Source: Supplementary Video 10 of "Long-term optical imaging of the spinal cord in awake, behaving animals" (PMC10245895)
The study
The authors implant a chamber and glass window over the lumbar spinal cord of mice after removing the overlying bone, place a transparent fluoropolymer (Teflon AF) film under the glass, and develop motion-correction software for imaging awake animals.

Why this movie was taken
It is part of the test of the window and of alignment between sessions. One Thy1-GFP mouse, with GFP in axons, was imaged repeatedly; the view appears to be widefield one-photon fluorescence, in greyscale, and the mouse was probably awake. The window gives a view of the dorsal cord, including the midline dorsal vein and dorsal ascending venules. Coloured dots are vasculature features tracked by DeepLabCut. Sessions were aligned by cross-session motion correction; plain black areas are probably regions without data after alignment. Single panel; the day is printed top left (Day 1 to Day 479). No scale bar is visible in the frames supplied.

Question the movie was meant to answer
How do the view through the window, the GFP signal and the tracked vessel features compare between sessions?

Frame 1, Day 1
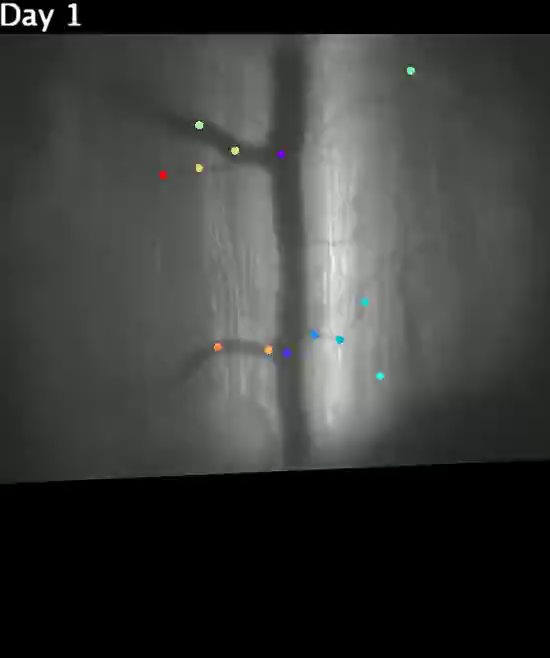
The dorsal lumbar cord is alive under the window, drained by a large midline vein and flanked by axon tracts that carry GFP. Blood contains no GFP and haemoglobin absorbs light, so the dorsal vein and the venules joining it stand out as dark branches against the glowing white matter. The dorsal venules carry blood from the cord tissue into this midline vein. The fine bright streaks running parallel to it are GFP-filled axons or small bundles, probably mostly ascending branches of dorsal root ganglion neurons in the dorsal columns, which carry touch and body-position signals toward the brain.

On Day 1 the tissue over the cord is clear enough to resolve these streaks on both sides of the vein, along with two large venules on one side and finer vessels on the other. The axon signal is stronger on one side, which could reflect uneven labelling but also tilt, focus or illumination. Away from the midline everything blurs, probably because the cord curves out of focus and light scatters.

Removing bone normally provokes inflammation and fibrous regrowth that clouds such windows. The coming sessions test whether axons stay visible and whether the tracked venous branch points keep their arrangement.

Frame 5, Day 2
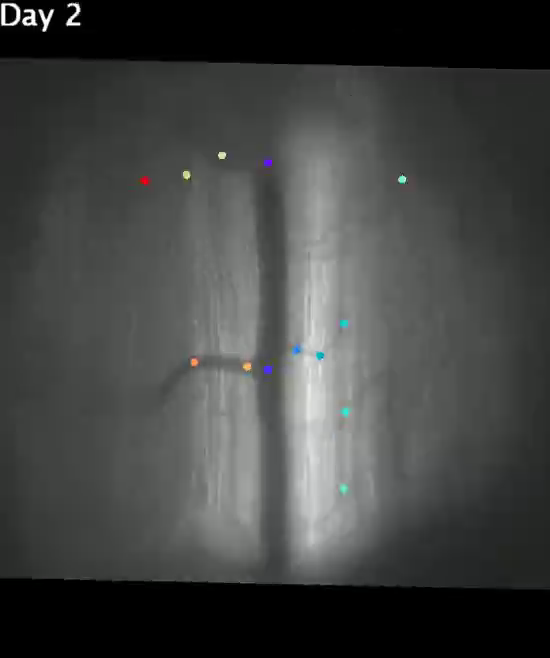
The dorsal cord keeps the same venous layout from Day 1 to Day 2: the curved lower venule still enters the midline vein opposite a fine vessel, and the vein is about as wide as before. A day is too short to expect much remodelling, so this mainly shows that the vessels survive and stay open to view early on.

The cord has shifted lengthwise relative to the clear part of the view. GFP-filled axons can now be followed well beyond the lower venule on both sides, while the upper venule has dropped into the dim margin. It probably persists there, hidden rather than lost, since the vein itself fades at the same level. Posture may have slid the cord under the window, though repositioned optics could do the same.

The spacing of the midline junctions barely changed, but the far lateral marker moved toward the lower venule by about three vein widths, close to the shift of the field edge. It may therefore follow something in a layer above the cord, such as a dural vessel, although the line it should sit on is faint. Another marker on the brighter tract was more likely reassigned by the tracking than carried by a moving vessel.

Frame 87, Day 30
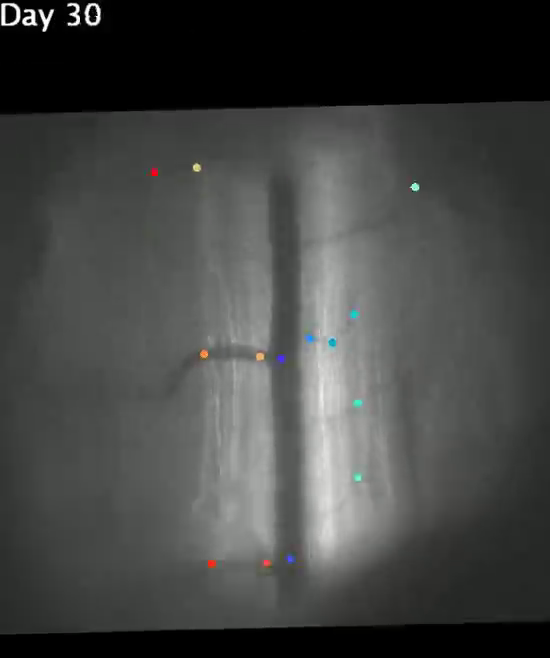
The cord keeps its venous layout through the first month, and the tissue above it stays clear enough to resolve GFP-filled axons. The midline vein shows no obvious change in width, and the curved venule still joins it opposite the same fine vessel, arguing against major venous remodelling. The upper venule was clearly visible again on Days 7, 21 and 26, confirming that it had only been hidden.

A faint venule now joins the vein at the opposite end. It also appeared on Day 15 but was missing when the upper venule was in view, so the cord is probably sliding back and forth relative to the clear region rather than sprouting a vessel.

Near that end, some axon bundles angle away from the midline, perhaps where dorsal root fibres join the dorsal columns. Elsewhere, scar often clouds spinal windows within weeks; no such progressive loss is evident here, though without a comparison this cannot be credited to the film.

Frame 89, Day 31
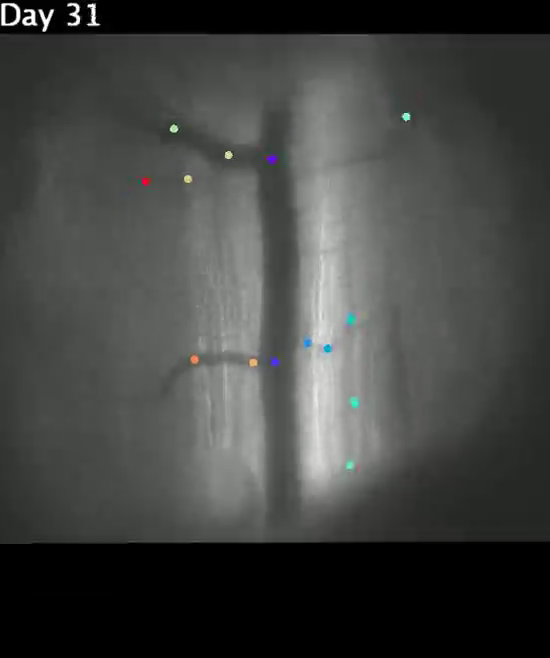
The cord has slid back lengthwise beneath the clear region overnight: the large upper venule is exposed again while the faint venule at the other end is lost. The tracked junctions on the cord keep their arrangement, so the same veins persist. The midline vein may look slightly wider, but too little to claim dilation.

GFP axons beside the vein now end closer to the lower venule, against a hazy patch. Degeneration is unlikely, because the haze and the dim margins have shifted together relative to the venules. The patch probably lies in tissue over the cord or at the window edge, hiding intact axons.

A fine oblique line opposite the upper venule, with its lateral marker, has also moved away from the lower venule, by almost the same distance as the margin. The same marker behaved this way between Days 1 and 2. It could be a different vessel, but more likely lies in an overlying layer, such as dura, that does not travel with the cord.

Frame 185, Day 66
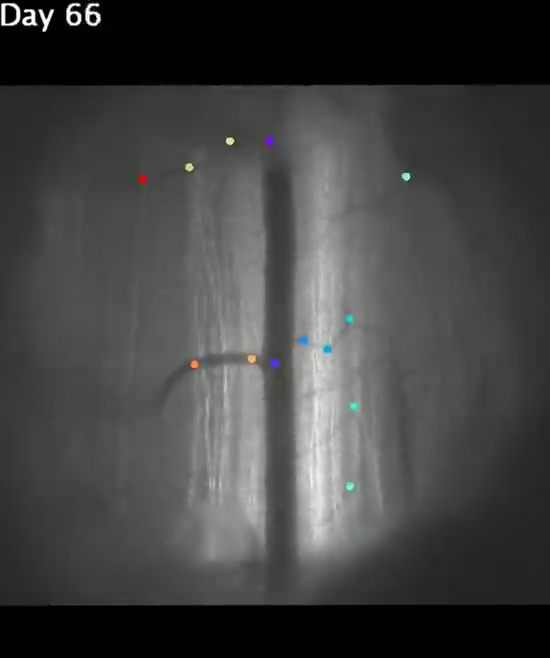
The dorsal cord keeps its GFP axons and main venous layout into the third month, while its lengthwise position continues to vary. The large upper venule was in view through Day 42, almost covered on Day 49, clear on Days 55 and 61, and is hidden again now, so its loss is exposure rather than regression; the markers left in that dim margin are not evidence of vessels. The midline vein looks slightly narrower than on Day 31, so the possible widening did not last.

Beyond the lower venule, the same wavy axon bundles now continue past where haze cut them off on Day 31, supporting the view that they were covered, not degenerating. The fine oblique line opposite the upper venule has shifted toward the lower venule, along with the haze, strengthening the case that it lies in an overlying layer, perhaps dura.

Faint oblique lines now cross the brighter axon tract, barely discernible on Day 31. They may be small vessels, newly grown or simply better focused.

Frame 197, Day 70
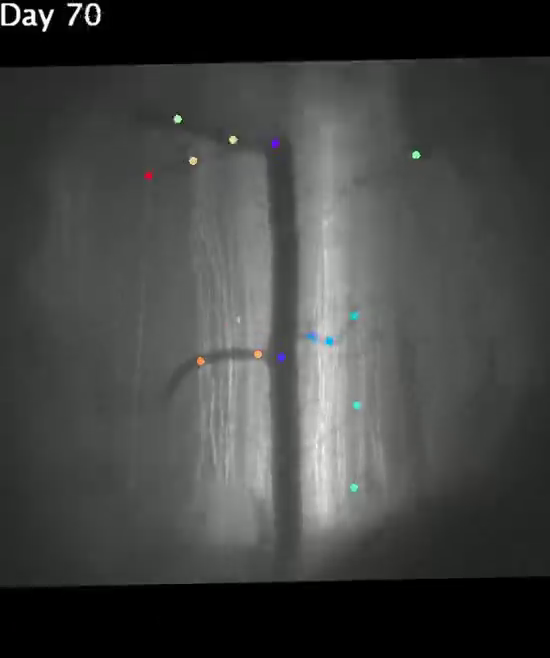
The dorsal cord keeps its veins and GFP axons over these four days, and the main change is still where the cord sits beneath the clear region. It reversed direction within days: the upper venule was partly exposed on Day 67, hidden on Days 68 and 69 while the faint venule at the opposite end emerged, and is clearly back now. Shifts this quick and reversible fit posture or positioning, not vessel growth and regression.

The haze boundary has moved toward the lower venule, hiding axon segments that were visible on Day 68. The fine line opposite the upper venule moved away from the lower venule by a similar amount, again behaving like something in an overlying layer.

The markers on the oblique lines crossing the brighter tract instead stay nearly fixed relative to the lower venule, so these are probably small vessels on the cord itself. They were distinct on Day 68 and are fainter now, probably from focus rather than loss, so their first appearance need not mean new growth.

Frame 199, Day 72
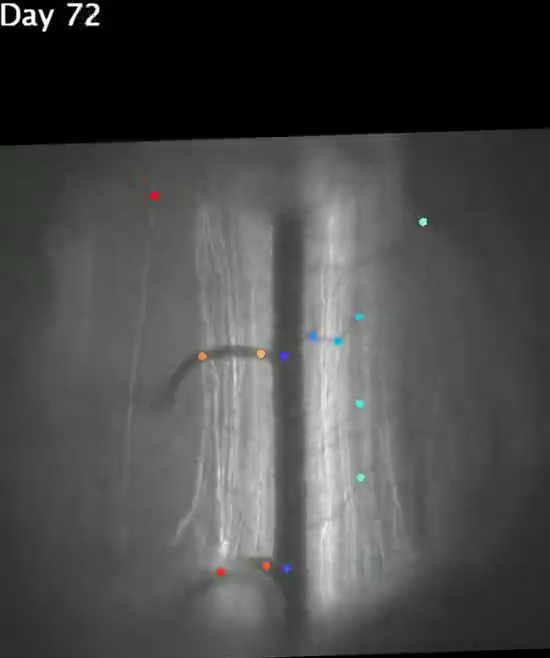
The dorsal cord has slid lengthwise again within two days, with no sign of vessel or axon remodelling. The upper venule is covered, while the venule at the opposite end is exposed and more distinct than before, which confirms it persisted while hidden. The midline vein keeps about the same width. The dim margin, haze and fine oblique line moved with the edge of the imaged field, while the lower venule held its place in the aligned view. The cord therefore probably moved under a nearly fixed window, as posture could cause, though a margin set by the optics would look similar.

GFP axons also look sharper, and the oblique lines crossing the brighter tract are clear again at nearly the same positions, supporting changed focus over vessel loss. Axons hidden by haze on Day 70 run on past its old limit, so they had not degenerated. Near the exposed venule, bundles on both sides splay away from the midline, consistent with dorsal root fibres joining the columns.

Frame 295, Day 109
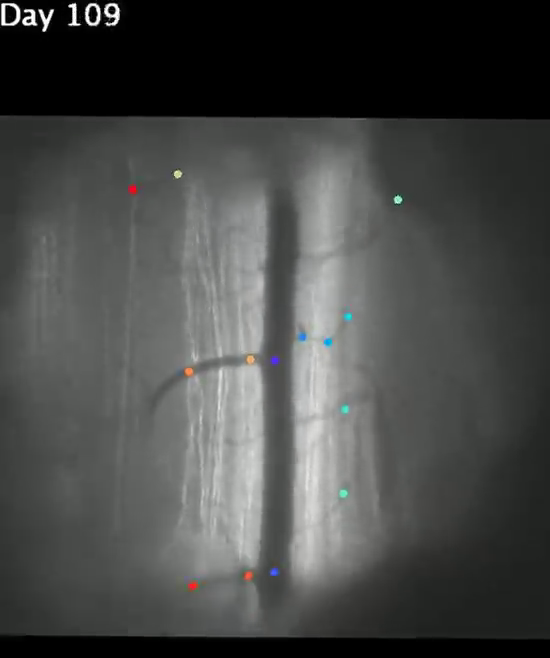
The dorsal cord keeps its veins and axon tracts, while fine vessels over or on it become more conspicuous. The oblique line opposite the upper venule darkened over several sessions and now reaches the midline vein, though whether it drains into it or passes above is unclear. Its distance from the lower venule still changed with the field edge, so it probably lies in an overlying layer. Thin dark branches also cross the opposite tract, on either side of the lower venule. Gradual enlargement or growth of vessels in healing dura is plausible, but better focus on them could look similar.

Focus did vary: far-lateral axons sharpened on one flank and blurred on the other, suggesting tilt rather than axon gain or loss. The midline vein kept its width. Lengthwise movement was smaller than before; since Day 77 the cord has held an intermediate position. The upper venule stays hidden, and only the fine vessel that runs lateral to it still shows, crossing a far-lateral axon. The opposite-end venule, hidden again by Day 77, re-emerged from haze by Day 89.

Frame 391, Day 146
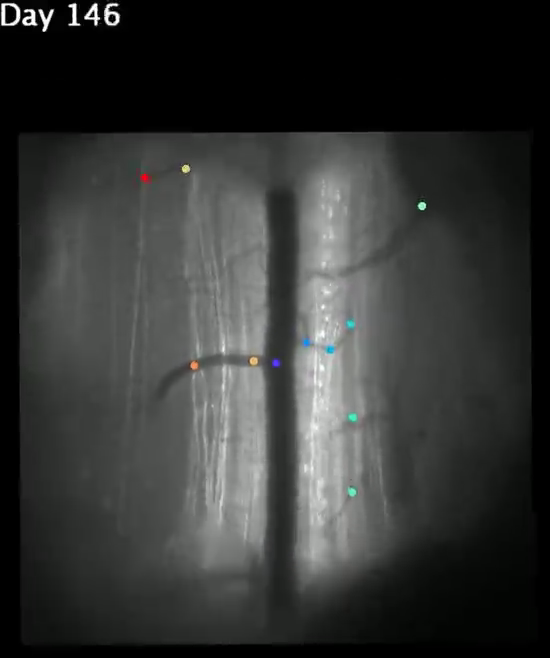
Axons in the brighter tract now look as if they are breaking down. On Day 127 this tract still glowed as smooth streaks. Local bright swellings appeared on Day 128 and became discrete beads in longitudinal rows by Days 129 to 130, first beyond the lower venule and by Day 132 along the rest of the visible tract. They persist on Day 146. Beads following axon paths probably mark swellings or fragments, as in Wallerian degeneration, where an axon cut off from its cell body fragments. GFP-filled debris inside phagocytes, or autofluorescent cells, could look similar. Most axons across the vein remain continuous, apart from one lasting bright spot and, on Days 129 to 132, a bright clump beside the opposite-end venule, so the change is largely one-sided.

Between Days 125 and 132 the cord also slid lengthwise, clearly exposing the opposite-end venule, which is hazy again now. Mechanical strain or compression might link the slide to the beading, but that is a guess. The background darkened and focus sharpened from Day 127, which may exaggerate the beads, yet they kept forming after that.

The midline vein and lower venule persist without obvious change in width. On Day 121 the oblique vessel seemed to line up with branches across the midline, which favours an overlying network, although those branches faded later.

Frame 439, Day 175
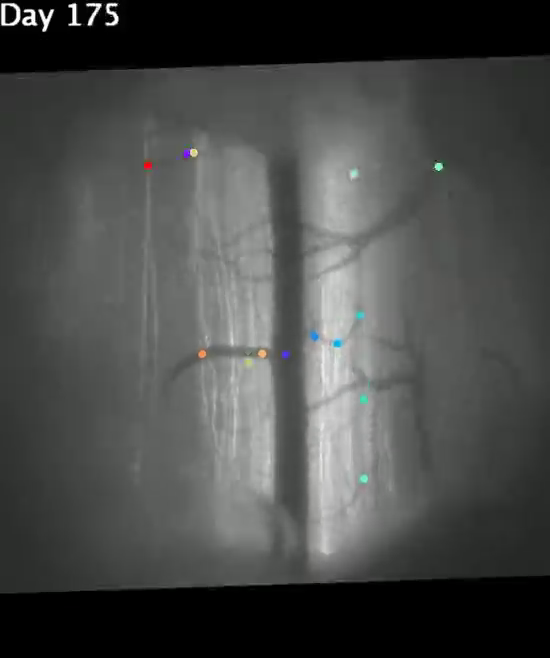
The beads in the brighter tract have largely disappeared, so whatever produced them was transient. They remained conspicuous through Day 151, thinned by Day 154 and were mostly gone by Day 162. Many had kept the same place along the tract for about three weeks before fading, which fits swellings or fragments of fixed axons, or settled phagocytes, better than wandering labelled cells. If they were fragments, microglia or macrophages may have cleared them, or the GFP within them may have been degraded. Swellings that subsided would also fit. Smooth streaks still run beside and beyond the lower venule, so many axons survived, and my Day 146 reading of breakdown now looks less secure. Nearer the oblique vessel the tract is mostly diffuse glow, which could mean axon loss or softer focus.

The oblique vessel now clearly forks beside the midline, with matching branches opposite, strengthening the case for a network passing over the vein, probably in dura or healing tissue. A second branched set joins a lateral trunk past the lower venule. Much of this was already visible on Day 151, only five days after it looked faint, so focus explains at least part of its emergence. The midline vein and lower venule persist.

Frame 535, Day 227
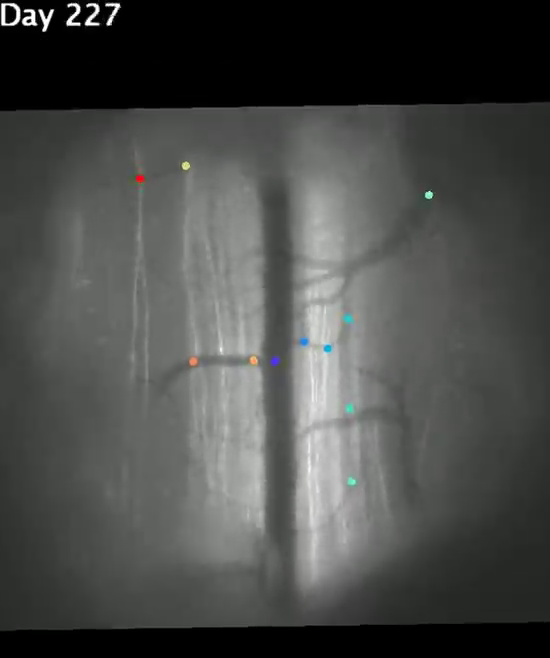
A dark patch, probably a small bleed, formed and cleared beside the midline vein during this interval, while the axons show no new breakdown. It was absent on Day 199, had appeared by Day 200 on the curved venule's side, toward the opposite-end venule, and reached about four vein-widths long on Day 202. It then shrank to a faint remnant on Day 209 and was gone by Day 211. Blood absorbs light, and sudden onset followed by shrinkage over about nine days suits blood being resorbed, although loose material or fluid under the window could look similar. The nearby axons and veins look much as before.

The cord and the branched vessels above it are behaving as two separate layers. Both networks, the fork beside the midline and the set beyond the lower venule, have shifted lengthwise relative to that venule, in the same direction as the dim margin, while the small tracked vessels on the brighter tract keep almost the same distances from it. Both networks therefore probably lie in dura or healing tissue.

Smooth GFP streaks now run sharply along the brighter tract, and its beads have not returned; a few isolated bright spots came and went across the vein. The midline vein and lower venule persist at similar widths.

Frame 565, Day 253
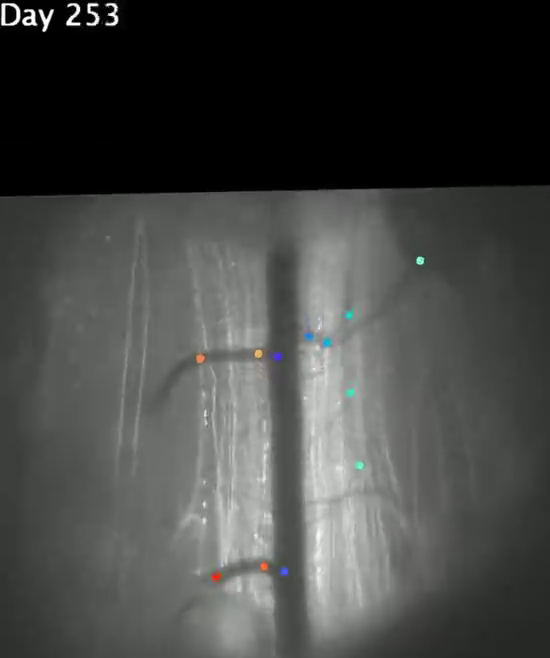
Some dorsal column axons are beading again, this time on both sides of the midline vein. On Day 240 the tract on the curved venule's side still showed smooth GFP streaks. By Day 244 bright beads lay in a row along it beyond that venule, while a bright line, still mostly continuous, ran close beside the midline vein. By Day 253 that line too had broken into beads, and beads had appeared in the opposite tract. A streak turning into a row of beads favours swelling and fragmentation of an axon over phagocytes gathering there, though phagocytes carrying debris remain possible. Smooth axons run alongside, so probably only a subset is affected. Sharper focus may contribute.

Between Days 236 and 239 the cord slid lengthwise beneath the clear region, fully exposing the opposite-end venule at its former distance from the curved one. Beading also followed such a slide around Day 127, so mechanical strain could link them, but that is a guess: the slide by Day 72 brought no bead rows. Both overlying networks moved with the field edge, strongly supporting a separate layer. Their branches look thinner by Day 253, from regression or deeper focus.

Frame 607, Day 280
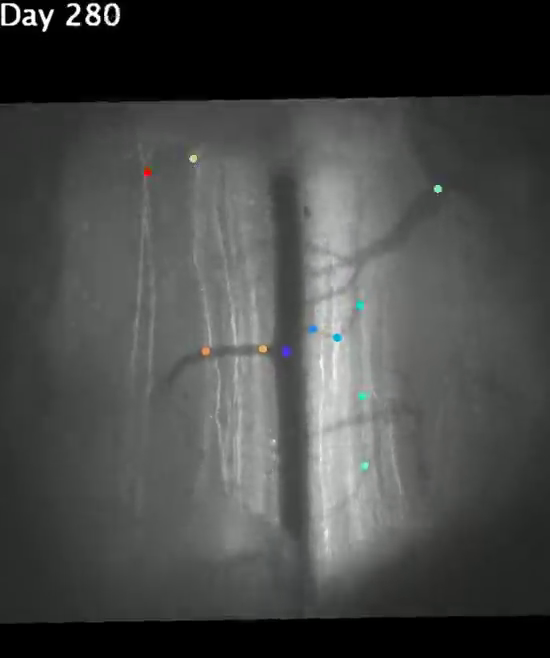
Most of the beading in the dorsal columns has subsided, leaving smooth GFP-filled axons. Bead rows were still plain on Day 255 on the curved venule's side, were much thinner by Day 268, and now persist mainly as a few bright spots beside the midline vein. Because neighbouring axons stay sharp, focus alone is a less likely cause. Swellings that recovered or fragments cleared by phagocytes would fit, and this second episode lasted weeks, much like the first.

The overlying vessels have become broader and darker, and the same fork was distinct again by Day 268. My Day 253 suggestion of regression therefore looks unlikely; fuller perfusion, dilation or shallower focus would explain this better. Both networks again slid with the field edge relative to the curved venule, while the opposite-end venule disappeared under haze. A small dark spot, visible since Day 268, travels with the fork, so it is probably a tiny bleed or pigment in that layer, or material on the window. The midline vein keeps its width.

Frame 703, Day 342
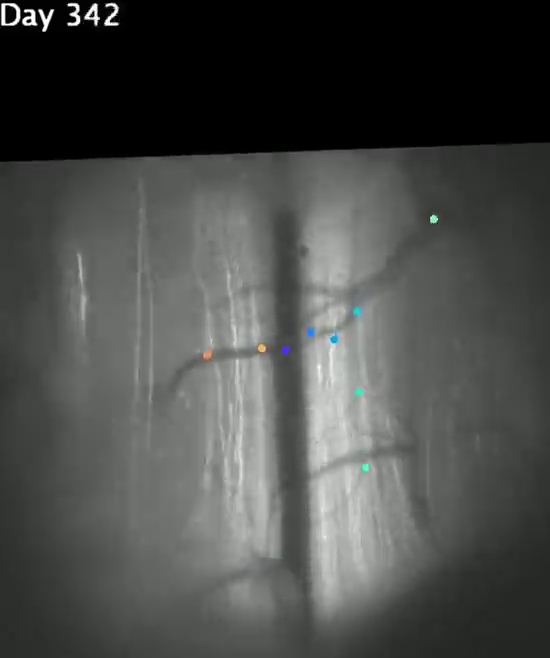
The overlying vessels run on both sides of the midline, making it more likely that they form one network in dura or healing tissue above the cord. Branches opposite the fork, seen on Day 175 and through Day 236 but faint around Days 268 to 295, became distinct again from about Day 307, and by Day 342 one forms an arc on that side. Fuller perfusion or remodelling could have revealed it, as could better focus. Between Days 325 and 342 both branched sets and the dark spot slid together with the field edge, relative to the curved venule. The spot has therefore kept its place beside the fork for over two months, which makes a small fresh bleed less likely than lasting pigment or material on the window.

The last beads beside the midline vein were gone by about Day 307, while neighbouring GFP axons persist. A bright far-lateral axon segment appeared on Day 337 and remains, probably from focus or clearer overlying tissue rather than growth, because the slide exposed new tissue at the same time. The opposite-end venule was clearly exposed on Days 337 to 339 and is already partly covered again. In the tract across from the curved venule, just beyond its junction, short axon segments have brightened. The midline vein keeps its width.

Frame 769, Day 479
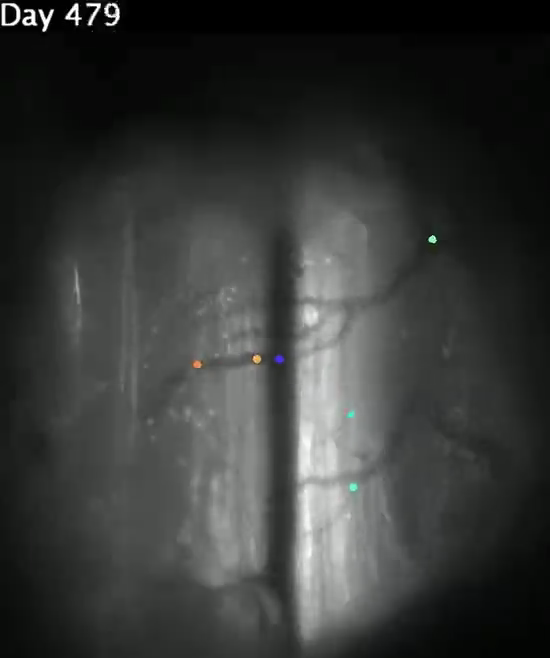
Some dorsal column axons appear to be degenerating on both sides of the midline, the strongest disturbance so far. By Day 349 GFP had concentrated in an intense line beside the vein, ending abruptly at the short bright segment seen on Day 342. It thickened through Day 389, had lost its near part and broken into pieces by Day 394, and faded to traces by Day 445, a sequence resembling swelling, fragmentation and clearance of an axon or small bundle. In mouse cord elsewhere, axons went from swollen to broken to gone within hours of a venule being blocked (PMC11014502), so these weeks suggest a slower process.

On the curved venule's side, beaded streaks on Days 349 to 352 became a bright mass by Day 357. It roughly doubled in area and grew a tail by Day 394, peaked on Day 406 and was gone nine days later. This could be swollen axon endings, although glare exaggerates its size and a cluster of fluorescent cells is possible.

Sharp axons there have given way to diffuse glow and scattered specks, perhaps debris, phagocytes or autofluorescent cells. Softer focus may contribute, but the overlying vessels remain crisp. The far-lateral axon segment faded and returned in place, supporting persistence.

The midline vein, curved venule and forked network persist, so lost markers at the fork reflect tracking failure rather than vessel loss.

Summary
The dorsal lumbar cord drains through venules into a midline vein, which appears dark because its blood absorbs light. Beside it run GFP-filled dorsal column axons, probably mostly ascending sensory branches. The midline vein and curved venule persisted from Day 1 to Day 479 without obvious remodelling. The cord repeatedly shifted lengthwise relative to the clear region, often within a day or two, hiding and exposing other venules.

From about Day 109, branched vessels became conspicuous. They moved with the field edge rather than the cord, so they probably lie in dura or healing tissue, and from Day 175 matching branches lay on both sides of the midline. A dark patch beside the vein, probably a small bleed, appeared by Day 200 and cleared by Day 211.

Most axons stayed smooth, with isolated bright spots coming and going from about Day 16. Rows of beads formed from Day 128, mostly on one side, and were largely gone by Day 162; a second set, present by Day 244, had thinned by Day 268. From Day 349 a stronger disturbance produced bright, swollen and beaded structures. The bright mass vanished between Days 406 and 415, and the bright line was reduced to traces by Day 445. Day 479 shows diffuse glow and specks where sharp axons had run, suggesting some axon loss.

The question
The movie answers this partly. The main venous layout can be recognised throughout, and many axons remain sharp to about Day 342 and are less distinct on Day 479. Clarity did not simply decline: more axons are distinct on Days 66, 109 and 253 than on Day 1, though focus and exposed area differ.

The GFP pattern changed more than the veins, with beads around Days 129–151 and 244–256 and fragmented or diffuse signal late on. Markers at the curved venule's junction were mostly consistent, but others entered dim margins, followed an overlying layer or disappeared while vessels remained visible. Brightness cannot be compared quantitatively, and one mouse without a control cannot show what the film contributed.

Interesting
1. Axon beading came and went before the late disturbance. Many beads kept their places for weeks, so wandering cells are unlikely; swellings may have recovered, or fragments may have been cleared by phagocytes. Both episodes, and the late disturbance, began within about two weeks of a lengthwise slide of the cord, which could mean strain, but the slide by Day 72 brought no bead rows and slides also change focus. I am moderately confident the pattern changed, but unsure why. Two-photon imaging of the same axons with labelled microglia, followed by histology, could separate these possibilities.

2. A branched vessel network emerged above the cord. It may reflect vessel growth or enlargement in healing dura. I am fairly confident it is a separate layer, but less sure it grew, because focus varied. Depth-resolved angiography with a plasma dye, then staining for endothelium and dura, would test this.

3. The late axon disturbance affected both sides while the main veins persisted. Compression, chronic inflammation, ageing or light exposure could contribute, and open veins do not rule out poor capillary flow. I am moderately confident that some axons degenerated, but have no evidence for a cause. Age-matched mice without windows, windowed mice with little illumination, capillary flow imaging and dorsal root histology would help.

